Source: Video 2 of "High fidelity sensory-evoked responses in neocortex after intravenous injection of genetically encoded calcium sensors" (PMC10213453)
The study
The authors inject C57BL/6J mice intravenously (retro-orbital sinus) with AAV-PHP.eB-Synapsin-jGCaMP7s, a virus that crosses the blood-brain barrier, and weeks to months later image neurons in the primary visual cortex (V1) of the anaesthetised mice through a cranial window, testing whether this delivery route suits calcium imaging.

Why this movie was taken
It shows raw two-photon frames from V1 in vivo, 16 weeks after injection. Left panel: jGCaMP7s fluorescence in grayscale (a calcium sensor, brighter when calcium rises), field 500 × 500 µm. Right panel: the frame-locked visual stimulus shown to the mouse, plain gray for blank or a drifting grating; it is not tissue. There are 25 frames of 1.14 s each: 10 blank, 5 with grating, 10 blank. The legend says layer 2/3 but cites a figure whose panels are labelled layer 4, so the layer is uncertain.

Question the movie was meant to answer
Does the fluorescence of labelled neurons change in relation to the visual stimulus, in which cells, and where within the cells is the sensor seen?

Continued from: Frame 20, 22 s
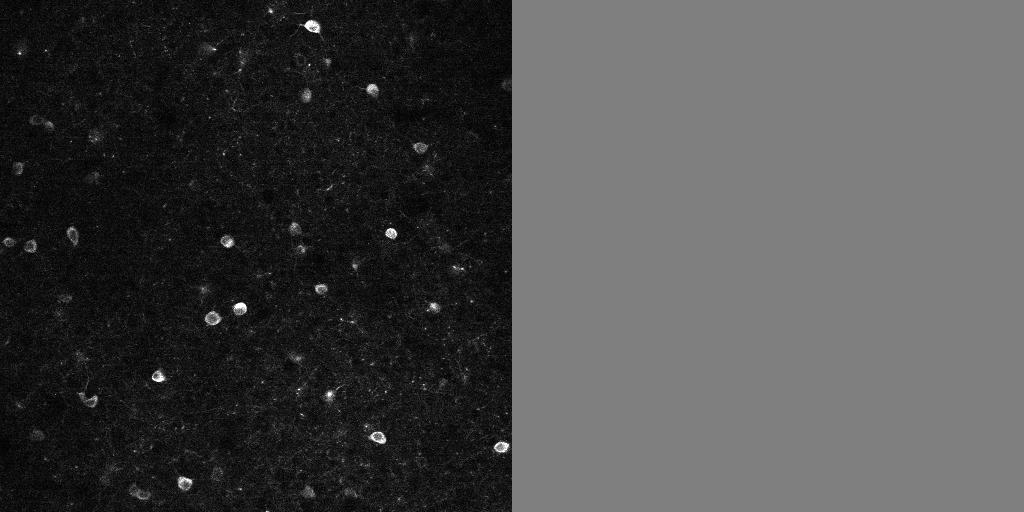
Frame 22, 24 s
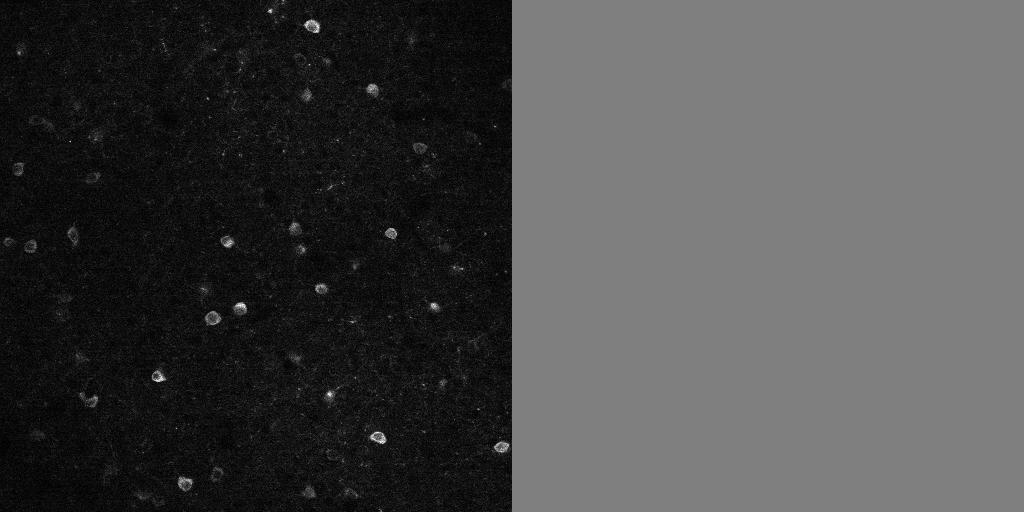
The strongest responders now fall fastest, so calcium clearance extends across the driven cells. From 22 to 24 s the top, lower-right-edge and right-of-centre neurons and the upper-right member of the central pair each lose about 35 to 40% of their jGCaMP7s signal while holding their positions. Their later fall fits higher peak calcium and slow sensor unbinding better than continued strong firing. The lower-right ring begins to dim only by 24 s. The haze and fine points between somata are sparse, though the neuropil is still about 30% above its pre-grating level.

The soma in the lower centre-right brightens sharply at 23 s, then drops below its earlier level by 24 s. So fast a loss is unusual for this sensor, so a brief depth shift is likelier than a burst; the cell left of and below the central pair blurs and regains its ring over the same frames.

The dark nucleus shows more clearly in the top and right-of-centre somata as they dim, again supporting cytoplasmic sensor. For the latter, this reopens signal strength, alongside changed plane, as a reason it looked filled.

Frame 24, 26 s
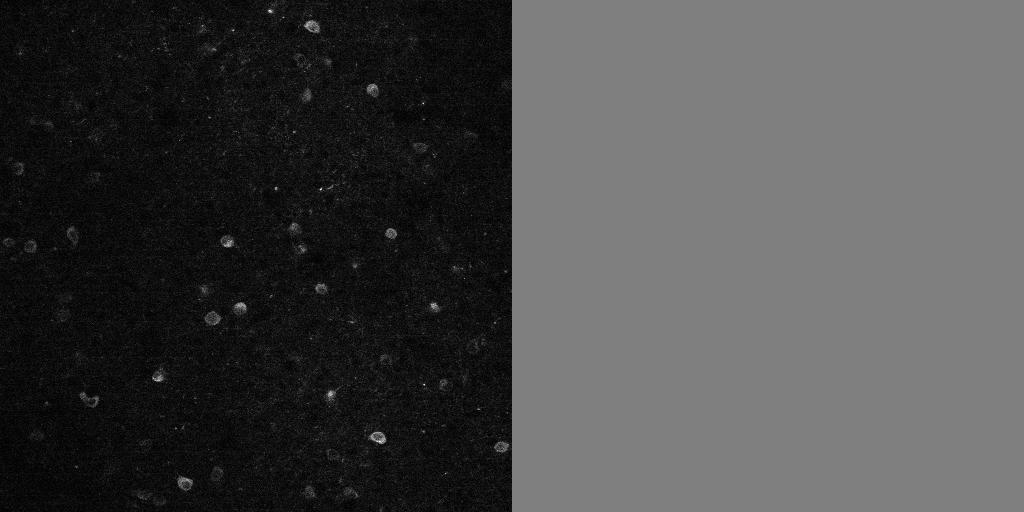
The driven cell bodies keep clearing calcium and approach their resting state. From 24 to 26 s, jGCaMP7s dims in place in the central pair, the right-of-centre neuron, the cell between them, and the top and lower-right-edge neurons. This gradual fall across several frames is what slow sensor unbinding and calcium extrusion should produce. The bright ring at lower right dims proportionally less, perhaps because it holds more sensor or resting calcium.

The neuropil swells briefly on top of this decline. At 25 s it falls in the upper field but rises in the lower half, by up to about a fifth near the bottom, with scattered fine points; at 26 s the upper field is slightly raised and the lower field has fallen again. In scan order this is one swell of about a second running from one frame into the next. With the screen blank, it is probably a short spontaneous network event like the one at 7 s. Focus also moves, since a faint ring appears in the lower centre-right as the blurred soma to its left disappears.

The right-of-centre soma and the lower-left member of the pair look more filled as they dim. Signal strength cannot explain that, so a changed plane is again likelier, and nuclear sensor is not shown.

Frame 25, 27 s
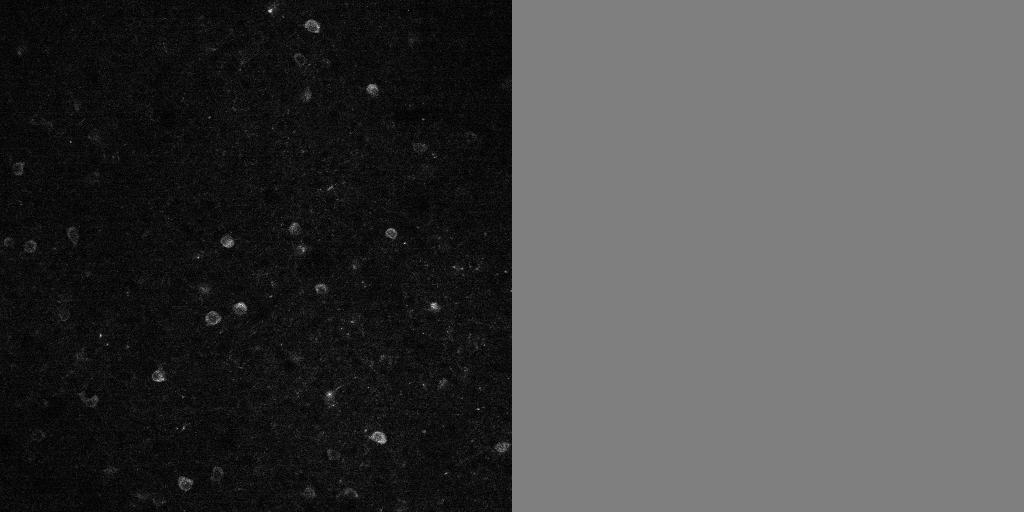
The network ends close to its pre-grating state, about 10 s after stimulus offset, although calcium clearance is not quite finished. Most driven somata keep about 5 to 25% of their jGCaMP7s rise. Over this last interval the central pair barely changes, but the top, bottom and lower-right-edge neurons lose about another fifth to a quarter of their remaining signal. The neuropil of the upper centre thins to near its resting level and two bright points there vanish, though a short process beside one persists. The middle of the field is slightly raised again, probably another small spontaneous fluctuation.

The right-of-centre soma and the lower-left member of the pair again show darker centres, without a large drop in brightness. Their filled look at 26 s was therefore probably a changed plane, and the sensor is mainly cytoplasmic, with signal also in processes. Focus still wanders: a faint ring sharpens near the top as a lower-left cell blurs.

Overall, the in-place rise and slow decay of many somata fits visual drive, but one presentation cannot prove it or show orientation tuning.

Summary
Visual drive reaches V1 through retina and thalamus. Spiking and synaptic input raise calcium in neurons, and jGCaMP7s brightens. On the blank screen (0 to 10 s) many somata first faded slightly over 3 s, most in the cells that later responded most, so the clip probably begins in the tail of an earlier response. The neuropil then fluctuated by up to a quarter, notably at 7 s, probably through spontaneous network events. When the grating appeared (11 s), neuropil signal climbed to about twice rest within one frame; the upper field lagged because it is scanned first. The neuropil rose to about 3.3 times rest and levelled off at 16 to 17 s, while many somata brightened in place, consistent with calcium building up over repeated spikes.

The neuropil held its level just after offset (about 17 s), then fell quickly, keeping about 40% of its rise at 21 s and 13% at 24 s. Somata fell later, most from 19 to 26 s, probably through calcium extrusion and slow sensor unbinding. By 27 s most kept only 5 to 25% of their rise. Small depth shifts affected some cells throughout.

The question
The movie answers this partly. Fluorescence does change in relation to the stimulus: it is low at 0 to 10 s, rises at 11 to 16 s and returns near baseline by 27 s, far beyond the blank-screen fluctuations. The clearest responders brightened and dimmed in place: the top, bottom and lower-right-edge neurons, the central pair, the right-of-centre cell and the rings above and below-left of the pair. Most other labelled somata rose too, more weakly or later, a few changed little beneath the brighter neuropil, and some left-hand and bottom cells are uncertain because focus moved. The sensor appears in somatic cytoplasm, with dark nuclei in several cells throughout, best in the lower-left member of the pair and the lower-right ring, and in neurites and fine neuropil, clearest at 13 to 18 s. The brightest somata reached the recording ceiling at 14 to 21 s, so their peaks and early decay are blunted. One grating presentation cannot prove causation or show tuning, cell type or layer.

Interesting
First, neuropil rose earlier than most somata and faded sooner. At 13 s it had about 70% of its rise, the somata mostly 20 to 60%; at 21 s it kept about 40%, many somata 60 to 95%. Afferent and local axons may lead while somata integrate and clear calcium slowly. I am fairly confident of the order, but not of the source. Faster imaging with sensor restricted to thalamic axons or to somata would separate these.

Second, the bright ring at lower right did not rise above its surroundings during the first three grating frames, then climbed from 15 s to a peak at 18 to 19 s, after the grating had ended, and held until 23 s. The cell right of the top neuron also rose late, peaking at 18 s. Weak drive, early inhibition or an offset response could explain this, and focus may add. My confidence in the delay is moderate. Repeated gratings of several durations and orientations, with a static red reference label to track depth, would test it.

Third, the top neuron kept nearly its full signal at 21 s, about 4 s after offset, when left-edge cells had lost more than half. Higher peak calcium, weaker buffering or extrusion, or continued firing could explain it, and clipping flattens its peak. I am confident that it lasted, but unsure why. Targeted electrical recording during imaging would show whether spiking continues, and a cell-type label would show whether it is an interneuron.

